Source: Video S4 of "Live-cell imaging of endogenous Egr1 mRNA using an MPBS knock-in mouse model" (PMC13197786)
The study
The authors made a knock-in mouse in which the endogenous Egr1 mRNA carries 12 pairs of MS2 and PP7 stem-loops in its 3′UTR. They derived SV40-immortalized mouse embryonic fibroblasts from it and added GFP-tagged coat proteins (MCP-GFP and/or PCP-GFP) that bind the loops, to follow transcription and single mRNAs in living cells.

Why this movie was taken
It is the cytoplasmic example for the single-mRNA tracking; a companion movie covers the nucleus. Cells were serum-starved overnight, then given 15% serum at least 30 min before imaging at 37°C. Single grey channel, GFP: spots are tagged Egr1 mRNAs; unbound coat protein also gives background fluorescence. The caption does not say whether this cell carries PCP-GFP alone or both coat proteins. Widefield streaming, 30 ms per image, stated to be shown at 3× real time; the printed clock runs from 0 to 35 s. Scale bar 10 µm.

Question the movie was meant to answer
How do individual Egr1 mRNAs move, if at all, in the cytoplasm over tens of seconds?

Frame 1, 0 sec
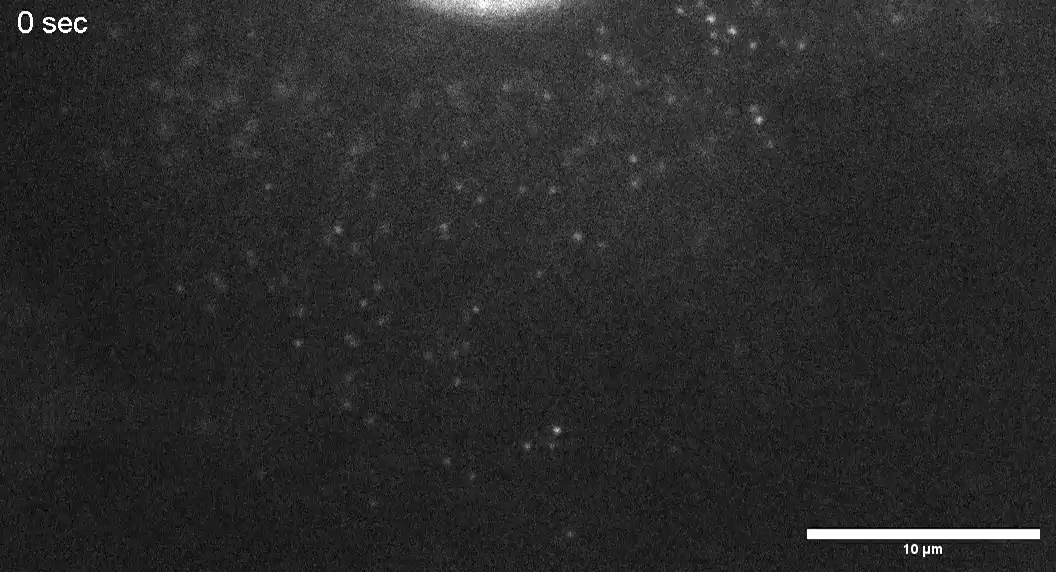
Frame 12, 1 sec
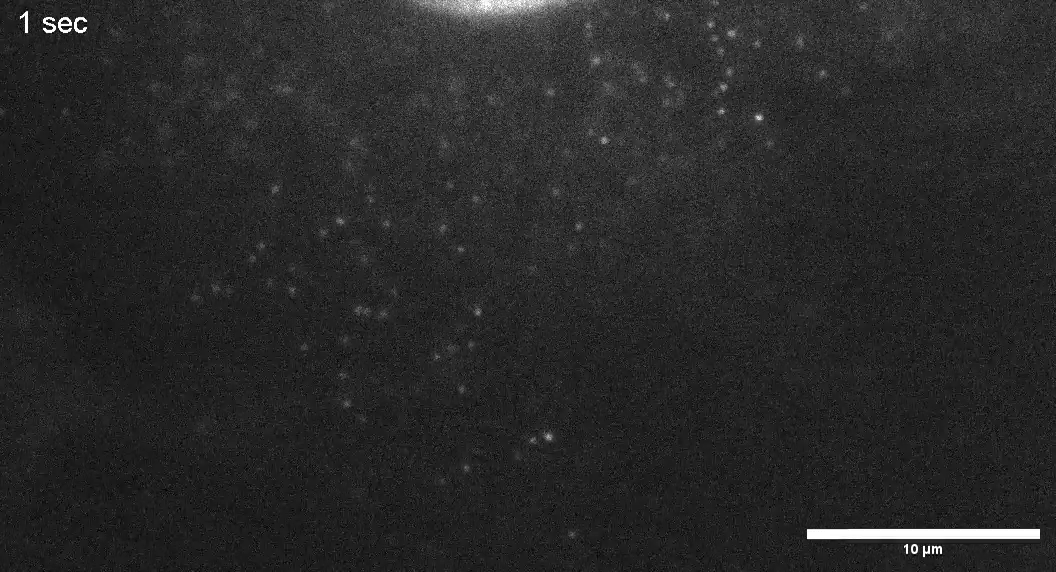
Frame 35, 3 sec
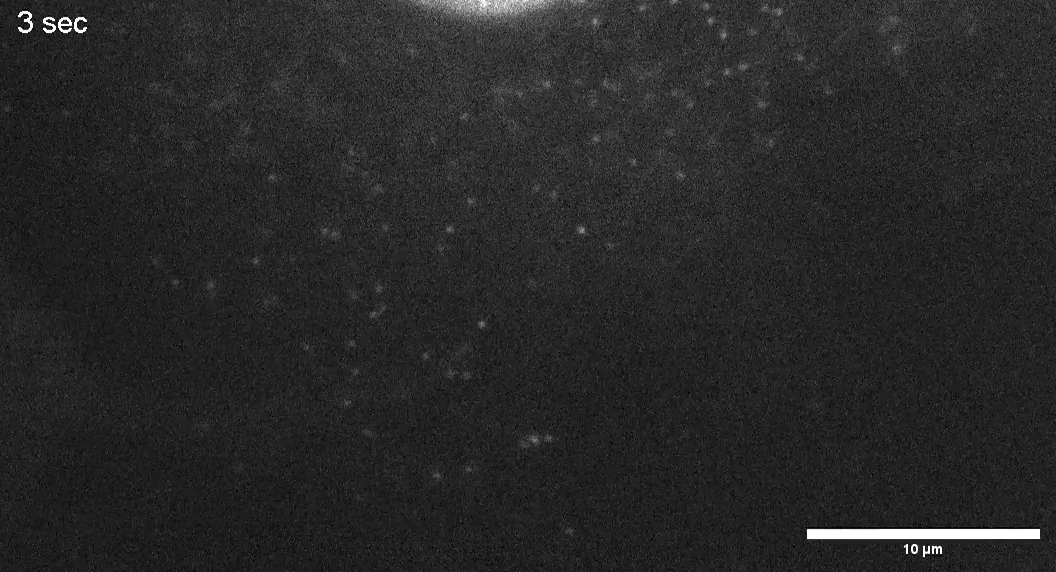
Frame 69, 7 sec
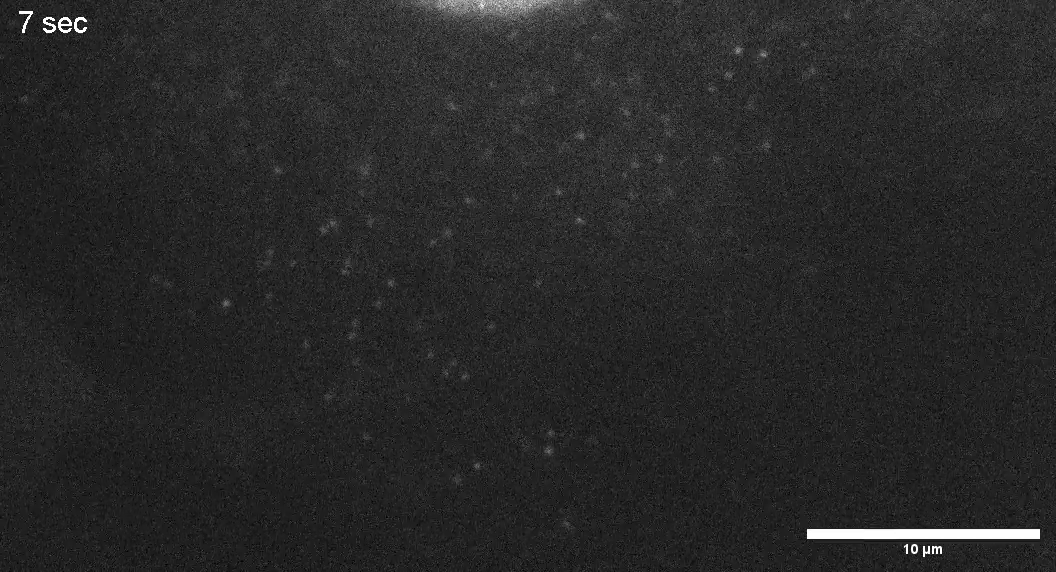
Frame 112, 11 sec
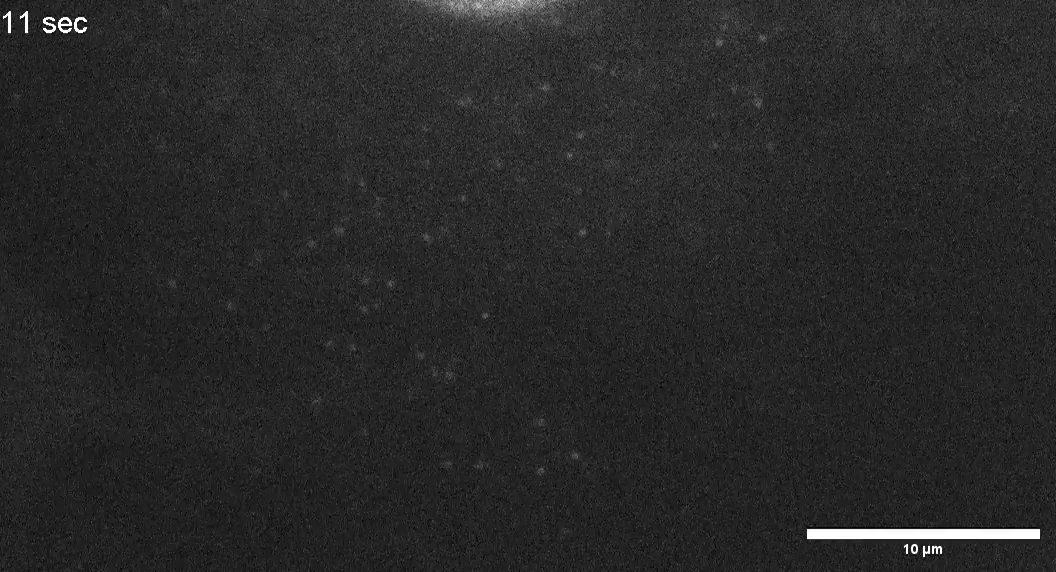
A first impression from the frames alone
One cytoplasmic address keeps a bright Egr1 mRNA for the whole 35 s, as if it is corralled or on an elastic tether. Seen in frames: a bright mRNA lies within roughly half a micrometre of one point in almost every sampled frame from 0 to 34 sec. It is never still. It strays about 1 µm around 13 sec and somewhat less around 19 sec, and returns each time. The notes record these returns separately but do not join them into one 35-s home. Established: at 0.03 µm²/s, the movie's own estimate, free 2D diffusion would carry it about 2 µm in 35 s. Inference: a restoring element or enclosure is likelier than slow diffusion alone, for example polysomes on a flexible ER or cytoskeletal anchor, or an organelle-bounded pocket. This differs from the nearly fixed mRNA. Caveats: it was chosen because it stayed visible, and different molecules could have replaced one another there.

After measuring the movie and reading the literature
A roaming mRNA that stays near home
One bright Egr1 mRNA spot in one cell keeps moving for 35 seconds yet repeatedly returns to the same roughly one-micrometre area, probably a longer look at the 'corralled' motion the paper already reports, though the part where it is certainly a single molecule does not prove this once hand-picking is allowed for.

The authors tagged endogenous Egr1 mRNA to see how single copies move. The first reader noticed one bright cytoplasmic copy that seemed to keep one address for 35 s.

The observation holds for that one spot. It is present in 343 of 343 frames without a gap and within 0.5 µm of its median position in 73% of them. It leaves and returns eight times, once from 1.55 µm away at 13 s. Its centre before and after that trip differs by only 0.09-0.20 µm. Stage drift is too small to matter. For the first 7 s, however, a second bright mRNA is close enough to be exchanged with it.

Is it really held? The evidence against comes first. Where the molecule is best identified (frames 103-306), randomising its own step directions gives P 0.028-0.040, which vanishes (0.52-0.65) after allowing for choosing the best of 26 tracks; frames 75-343 reach only 0.09-0.31. The second half alone does not demand confinement. For confinement, the whole track diffuses at 0.064 µm²/s but spreads over 0.23 µm² instead of about 1.2, and its displacement curve flattens after 5 s. A restoring model beats free diffusion by 10 AIC units and beats generic subdiffusion. Among 25 long tracks it has the lowest spread for its speed, a minimum that free diffusion reaches in 0.7% of simulations. I put confinement of this spot at about 60%.

What would confine it is unseen: the movie has no ER, cytoskeleton or ribosome marker and no drug. A plain elastic tether is unlikely, because the 13 s excursion is too fast for the fitted spring (0.15%), but it is also too fast for uniform free diffusion (0.4%). A leaky pocket, shifting anchor or brief transported run remain open.

Other spots give a mixed picture. Only 3 of 18 other long tracks clearly prefer a spring over both alternatives, and 7 fit free diffusion best, although the 25 tracks together spread less than free diffusers would. Nuclear mRNAs are nearly fixed instead.

The source paper already places 37% of cytoplasmic Egr1 mRNAs in a corralled class and shows a similar trace about 1 µm wide. Corralled beta-actin mRNA, loosened by puromycin, and axonal mRNA held in actin patches for minutes are published. What remains new is one example of return over tens of seconds, of modest interest until many long tracks are counted.

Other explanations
1. Free diffusion plus choosing the most homebound survivor, about 25-30%. For: the best-of-26 results above; at D=0.03 it would happen in 3-5% of single runs and 51-76% of best-of-26. Against: measured D is 0.064; whole-track population null 0.7%.
2. Generic subdiffusion, about 10%. Fractional Brownian motion AIC -1.2 against -10.3 for a spring, alpha 0.89; 3 of 18 other tracks prefer it.
3. Several molecules. Exchange before frame 73 is plausible. Replacement in frames 103-306 is judged under 10% (inference from no gap and no close neighbour).
4. A simple elastic tether as the only element: disfavoured. With fitted values it gives a 1.55 µm excursion in 1.7% of runs and the 1.33 µm move in six frames from frame 122 in 0.15%. Free diffusion at D=0.064 gives that move in only 0.4%, so the excursion speaks against every uniform model, not the spring alone. Excess kurtosis in x is 2.1, in y -0.2. A brief transported run is untested.
5. Stage drift: rejected. Bulk co-movement of the area: not supported.

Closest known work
Nearest: PMC13197786 (source, opened), same class of motion in the same cells, plotted to 1.5 s. Left as new: one example of return over 25-35 s.
PMC4764586 (opened): corralled MSD plateaus of single beta-actin mRNAs, tighter near focal adhesions, freer after puromycin; cites dwelling over a minute at adhesions. Different mRNA, mechanism tested.
PMC9804286 (opened): axonal beta-actin mRNA confined in actin patches, boutons and filopodia, rarely leaving, minutes of imaging. So long confinement of an mRNA is itself known; neurons.
PMC11347133 (opened): poly(A)+ mRNA in COS7 cells, stationary/confined/diffusive, confinement radii, tracks of 720 ms or more.
PMC7326962 (opened): VSV nucleocapsids hop between harmonic traps (sigma 0.06 µm, about 1 s); viral, smaller.
PMC9217131 (opened): XBP1 mRNA tethered to the ER by translation, with ER marker.

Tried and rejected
The automatic linker broke the track and could not settle identity near the partner; replaced by a path optimiser and a frame-by-frame look. First fBM and spring-plus-drift fits stuck at their starting values, redone in a check. My earlier count '8 of 18 tracks have a restoring term' was too generous: three of those (49, 54, 71) have sd 0.05-0.08 µm, about localisation size, and two are near ties; narrowed to 3 of 18. Selection correction of the unambiguous part, missing before, was run and went against the claim. Spring versus flat corral is unresolved: with a relaxation of about 2 s there are too few independent visits.

